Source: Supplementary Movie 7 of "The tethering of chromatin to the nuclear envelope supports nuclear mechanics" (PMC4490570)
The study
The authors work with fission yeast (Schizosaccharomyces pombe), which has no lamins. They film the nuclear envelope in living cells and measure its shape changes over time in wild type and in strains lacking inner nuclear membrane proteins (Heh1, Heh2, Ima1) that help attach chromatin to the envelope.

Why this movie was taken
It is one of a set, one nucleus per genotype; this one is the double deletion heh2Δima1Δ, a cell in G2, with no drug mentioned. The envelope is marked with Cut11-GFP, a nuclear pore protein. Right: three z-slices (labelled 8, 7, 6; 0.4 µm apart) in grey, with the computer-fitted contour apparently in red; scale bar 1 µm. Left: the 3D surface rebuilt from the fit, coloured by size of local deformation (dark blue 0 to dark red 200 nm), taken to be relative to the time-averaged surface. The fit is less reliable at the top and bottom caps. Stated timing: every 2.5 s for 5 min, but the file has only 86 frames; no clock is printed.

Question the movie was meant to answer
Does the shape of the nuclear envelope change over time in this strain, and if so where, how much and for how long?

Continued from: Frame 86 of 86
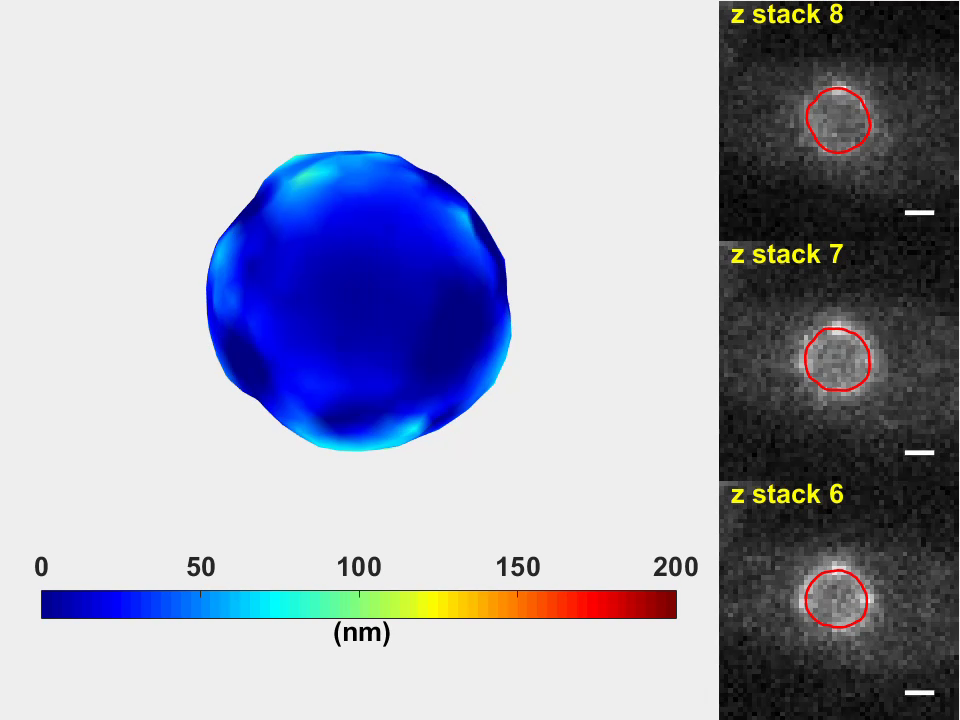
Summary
The fission yeast nucleus has no lamina, so membrane tension and chromatin tethers must resist the forces on it. This G2 nucleus, lacking Heh2 and Ima1 but keeping Heh1, stayed closed, about 2.2 µm across. Times assume 2.5 s per frame; if 86 frames span 5 min, they lengthen by about 40%.

At the start the nucleus was 2.3 µm long and 2.1 µm wide, with a bulge of nearly 200 nm toward one cell end. The bulge shrank to about 115 nm by 28 s and reached baseline by about 40 s, while the whole nucleus moved roughly 100 nm along the cell and, by about 50-60 s, shortened until nearly round. Smaller bulges then appeared in many directions, mostly lasting seconds. Strong ones reached about 165 nm at 155 s and again, in a bulge held for 15-18 s, at about 175 s; each largely subsided within about 5 s. In other work, envelope deformations in fission yeast depend on microtubules [PMC8015250], and chromatin tethers keep the response elastic and the recovery quick [PMC6829894]. Neither microtubules nor chromatin was labelled here, so the movie does not identify the force.

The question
The movie answers partly. The envelope's shape does change: outward bulges of about 60-200 nm arise at changing sites around the visible rim (frames 1, 45, 57, 69-71, 85). Most last one to four frames, about 2.5-10 s; two lasted about seven frames at high amplitude (1-7, 66-72). None persisted, though the early axial elongation took about a minute to relax (1-24).

Sizes and durations are uncertain. A camera pixel is about 160 nm, and more than half of the variation in the outline does not carry over to the next frame, so much of the flicker may be noise. The map does not remove movement of the whole nucleus, which explains some swaps (56-57, 60-61, 82-83), and it scores dents as zero. The caps are poorly fitted.

The set's wild-type nucleus also bulges, to about 180 nm for roughly ten frames. Its peak exceeds 100 nm in 22% of frames, against 43% here and 41% in the triple deletion. However, most of this nucleus's extra variation is frame-to-frame scatter, and the lasting part is similar (about 30 nm in both). One nucleus per strain cannot show a mutant effect.

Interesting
First, near-opposite sides sometimes bulged together while the nucleus lengthened across that line by 50-130 nm (frames 69-71, 78-79). This could be whole-nucleus stretching at nearly constant volume, driven by microtubules or chromatin. Confidence is moderate for stretching, low for cause. Test it by filming chromatin, microtubules and envelope together, with and without microtubule depolymerisation, including fixed cells to measure fitting noise.

Second, overall elongation changes slowly, while finer ripples mostly disappear within a frame. Two processes may act: perhaps a long axial microtubule push that was already ending when filming began, and fast fluctuations mixed with noise. Confidence is low, because the slow relaxation occurred once and its onset was missed. Test lifetimes across many nuclei with labelled microtubules and spindle pole body.

Third, Cut11-GFP is about 20% brighter than average on the rim at the first bulge (frames 1-12), and later about 10% brighter facing one lateral wall (frames 41-86). Clustered pores might mark a mechanically distinct patch, but later brightness matches bulging only weakly. Confidence is low, since a rim moving relative to the fit or a brighter neighbouring plane could explain it. Test with a second pore marker, labelled Heh1 and higher-resolution imaging, correlating pore density with deformation.

